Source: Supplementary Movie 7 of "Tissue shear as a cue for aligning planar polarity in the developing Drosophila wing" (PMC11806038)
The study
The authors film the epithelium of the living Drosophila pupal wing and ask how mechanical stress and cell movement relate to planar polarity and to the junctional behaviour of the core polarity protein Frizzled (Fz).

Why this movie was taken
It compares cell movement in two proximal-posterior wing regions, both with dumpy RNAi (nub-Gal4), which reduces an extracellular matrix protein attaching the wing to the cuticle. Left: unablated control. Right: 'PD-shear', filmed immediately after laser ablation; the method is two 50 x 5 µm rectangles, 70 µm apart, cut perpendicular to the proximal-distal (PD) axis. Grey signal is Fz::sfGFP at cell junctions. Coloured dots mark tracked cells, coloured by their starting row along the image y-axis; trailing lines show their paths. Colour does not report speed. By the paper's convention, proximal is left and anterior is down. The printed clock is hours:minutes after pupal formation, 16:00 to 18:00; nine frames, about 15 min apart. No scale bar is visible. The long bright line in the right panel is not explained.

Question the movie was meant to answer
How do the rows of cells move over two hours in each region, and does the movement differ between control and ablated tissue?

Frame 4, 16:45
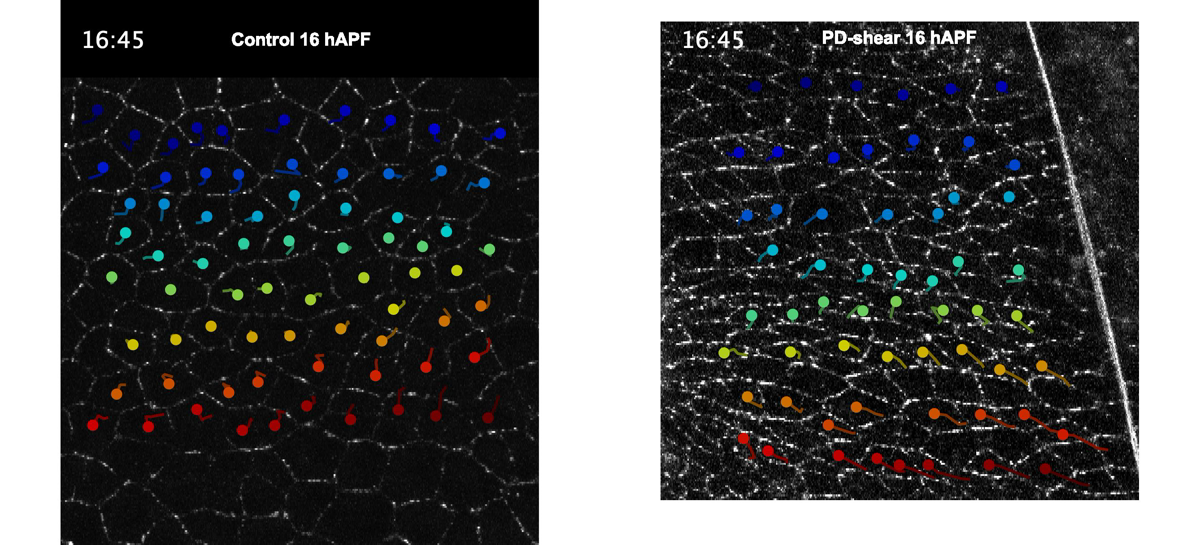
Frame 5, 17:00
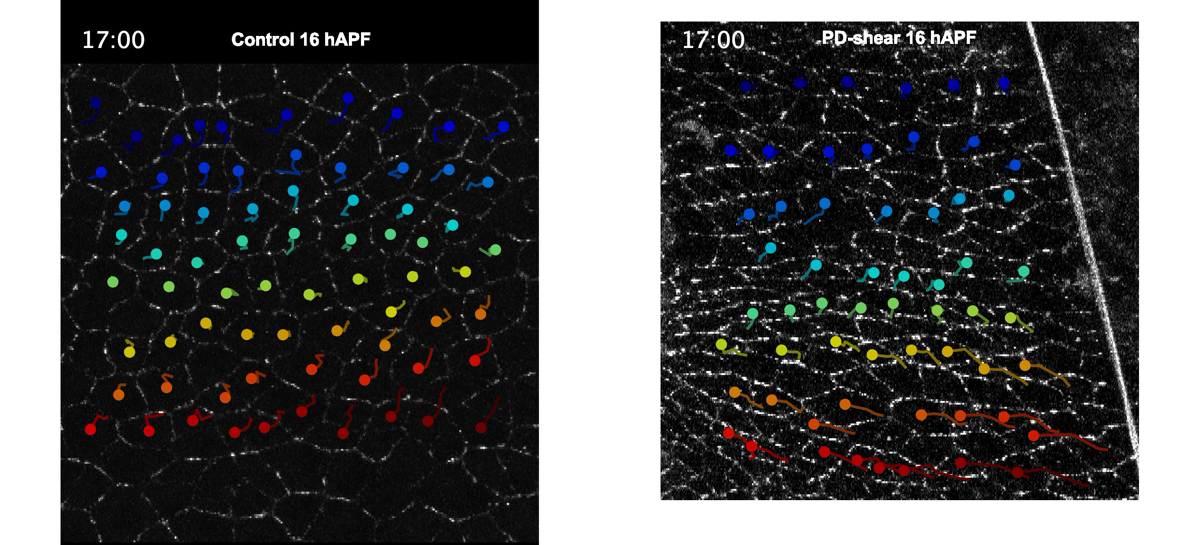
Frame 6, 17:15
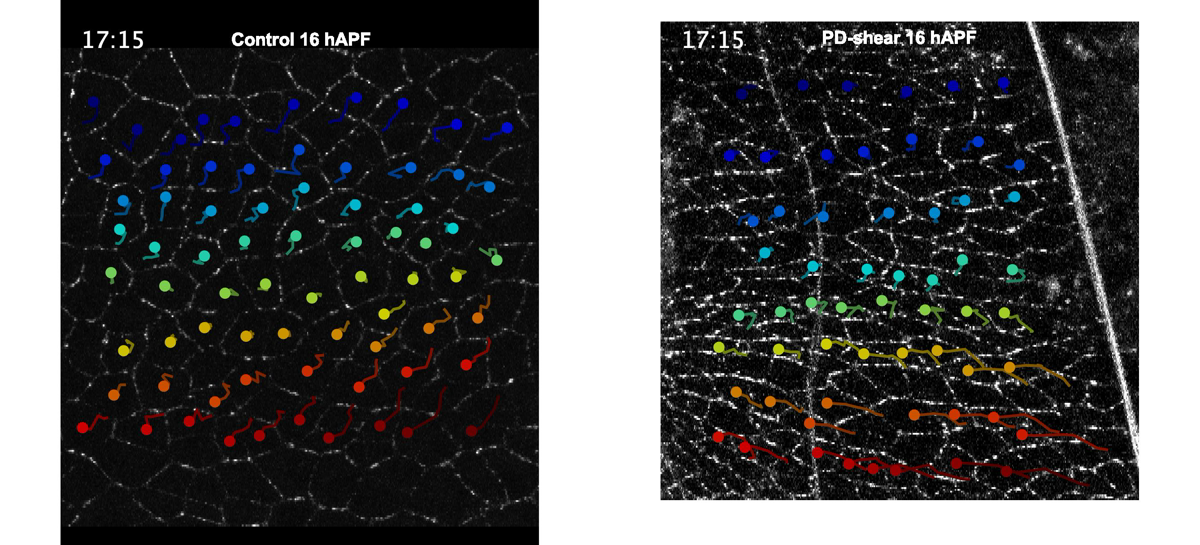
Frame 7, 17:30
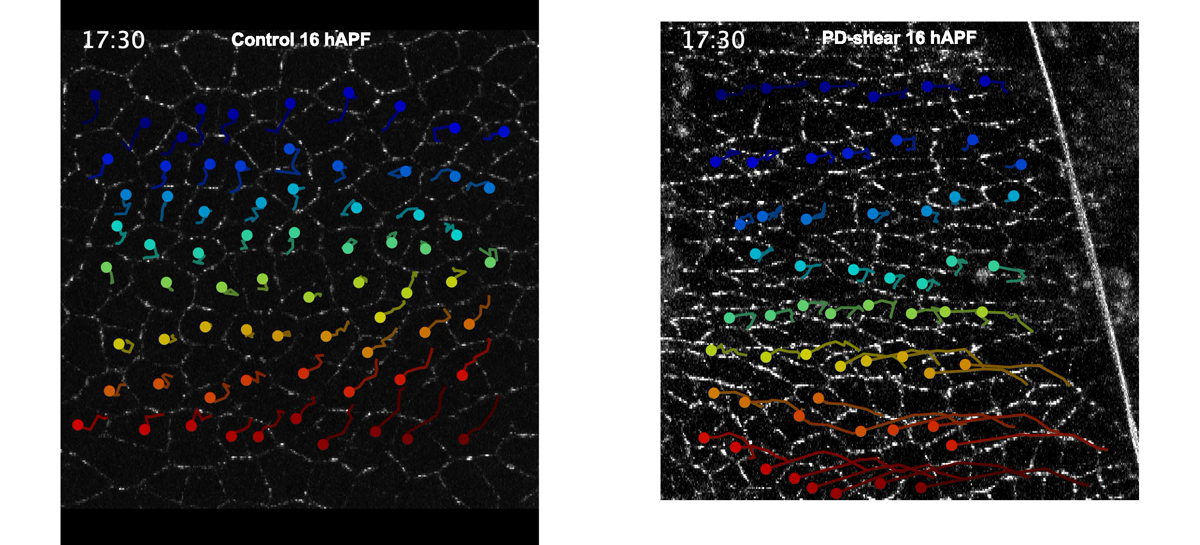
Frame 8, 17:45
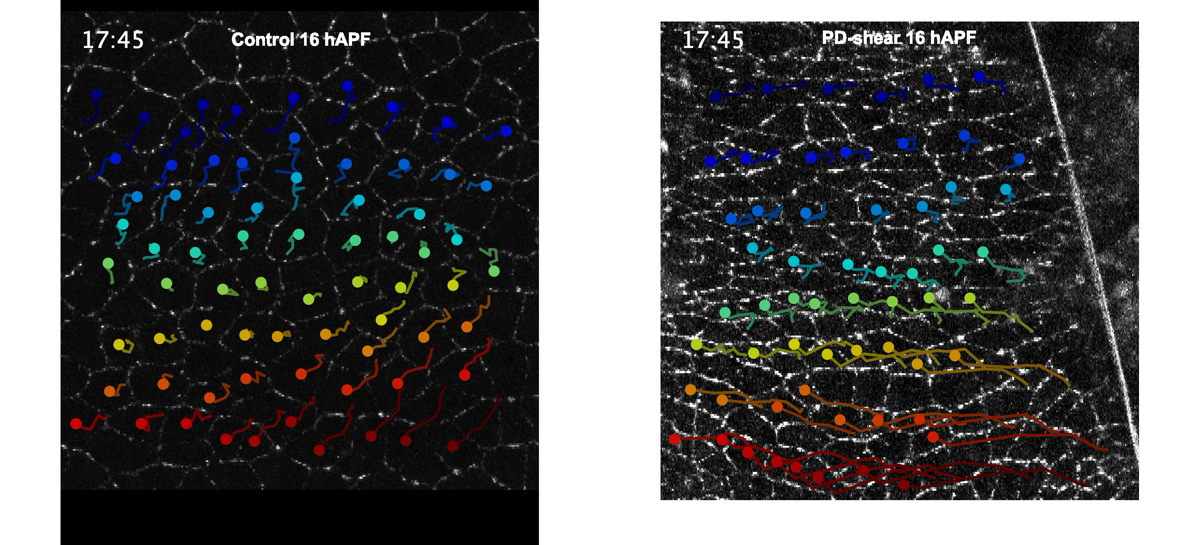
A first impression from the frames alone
Stepwise gap closure in the anterior rows: real collapse of intervening cells, or a tracking slip. Between 17:15 and 17:30 the tracked cells distal to a wide gap jump proximally several times farther than their row-mates just proximal to it. The gap nearly closes in both rows, by roughly one to one and a half local cell spacings. In the neighbouring yellow- and green-labelled rows, displacement rises more smoothly toward the distal end, as expected for continuous strain. In the orange-labelled row it is not monotonic: the two most proximal cells and the distal cells move more than the two between them. If real, untracked cells in the gaps were lost, narrowed or rearranged within 15 min. Alternatively, the tracker reassigned distal dots to the next cell, which would inflate about half of the reported anterior shortening.

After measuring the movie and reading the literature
Gap jump is partly slipped cell tracks
When cells beside a laser cut in a fly wing surge sideways between two frames, one gap in the tracked rows seems to shrink by half partly because the two tracking dots just behind it ended up on neighbouring cells, while the surge itself is real.

What could not be tested comes first: no full-rate frames or segmentation masks exist here, so cell identity rests on nine compressed frames, and the cause of any slip is untested. The most anterior (red) row could not be resolved.

After two slits are cut in the pupal wing, anterior rows move toward the hinge and shorten. The first reader saw distal cells leap at 17:15-17:30 while cells behind a gap hardly moved, and asked whether gap cells collapsed or distal dots slipped.

The numbers are right. Colour-linked dots give gaps of 87->42 and 105->62 px (orange) and 71->31 px (red) in one step. The bright line stays still. The leap belongs to a surge of nearly the whole region, absent from the control panel.

For the orange row, the image sides with the dots distal to the gap: 4 of 4 agree within about 8 px, forward and backward, in the larger windows. It contradicts 2 of 2 proximal ones: tissue at #45 and #49 moved about 36-38 px while the dots moved 8-11 px. A smooth flow fit using no tracks also puts them well ahead of their dots. In frame 7 dot 49 lies within 9 px of where cell 45 should be, and dot 45 has crossed a recognisable junction. These two dots and #52 are the three largest departures from local flow in 28 panel-steps.

Some measurements went the other way. Forward matching disagreed with 14 of 58 dots in this step, so disagreement alone proves little; a small window sent #49 to a false peak; #45 was already odd one step earlier; and warping gained little when these dots were dropped. I therefore rely on forward-backward agreement and claim only these two dots.

So 'tracking slip' is probably right for the orange row, but on the opposite side from that proposed, and its consequence is reversed. The row's end dots agree with the image, so end-to-end shortening is not inflated. The row's mean step is somewhat under-reported: -39, or about -49 px without #45 and #49. In the red row, backward matching supports the leap of #56, others conflict, and #52 is uncertain; real narrowing there is not excluded. Irregular sampling could exaggerate the surge.

The paper plots a one-interval shear peak at 16 h (Fig. 6d, n=2) and a delayed peak at 28 h (Fig. S6d). It describes manual tracking and correction; the slip is not mentioned in what I read. Tracking errors of this kind are well known (PMC13041987). This is a small quality-control artefact on a real surge of a kind the paper already shows.

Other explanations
1. Real collapse or loss of cells in the gap. Orange about 7%: tissue just proximal to the gap moved about 36-38 px in forward and backward matching, leaving no image step of the size the dots show. Red about 30%: not excluded; backward matching supports the large jump of #56 (71 px vs dot 76) and partly #53 (59 vs 51 in one window, -40 in the other).

2. Distal dots reassigned proximally, inflating about half the shortening. Orange about 3%: 4 of 4 tested distal dots agree with the image. End dots #43 (20-21 vs 23 px) and #50 (74-78 vs 72) agree too, and they alone give 286->238 px, 48 of 117 px total shortening. Red about 15%: evidence conflicts. Forward peaks for #53-#55 were shorter than dots (-32 to -40), but #56 is supported by a check (-72,18) and both backward windows, against its forward windows in a check. #57 and #58 are untestable at the panel edge.

3. Irregular sampling or missing frames making the surge look abrupt (20-25%, as a contributor). For: small and large steps alternate (#58: -10,-30,-4,-28,-12,-85,-17,-3). Against: no such step in the control panel, which may be a separate recording. It would not explain laggards.

4. Stage drift, duplicate frame, focus failure (<3%): line still; texture similar (SD 24.7 vs 24.4).

5. Smooth strain alone (<5%): the orange slope of 21% accounts for perhaps 15-18 of the 45 px (inference).

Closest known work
PMC13041987 (EpiCure; relevant passages opened) is nearest for the artefact. Same: epithelial segmentation and tracking make errors that alter measurements such as track speed and straightness and need manual curation. Differs: a general tool, not this movie.

PMC11806038 (source; opened). Same: single-interval peak in shear after ablation at 16 h (Fig. 6d). Differs: no gap, no track-identity failure in the passages read.

PMC4574473 (Etournay 2015; passages opened). Same: pupal wing flow tracked at cell level, Dumpy-dependent tension, laser cuts, with PIV used where cells could not be resolved. Differs: margin severing and dumpy mutants, not two slits in the blade.

PMC10843330: abstract opening only.

Left as new: only that two named orange-row dots in this movie are probably mis-tracked in one step. This is a quality-control detail, not biology.

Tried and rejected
- First block matching used wrong panel bounds and locked on border and bright line; discarded. Its line finder was redone in a check.
- Flow fit seeded with tracked anchors was partly circular; replaced by generic starts, which underestimate the fastest distal cells.
- Warp comparison with and without suspect dots: gains small and non-specific; red-gap correlations near zero.
- Single-direction matching as sole proof: dropped after calibration showed 14 of 58 disagreements in this step.
- The earlier idea that red dots #53-#55 overshoot: weakened by backward matching.
- Red row by eye over frames 6-8: no secure match.
- The local strain model in a check uses neighbouring tracks (excluding 45, 49, 52) for shape change only; translation was searched freely.

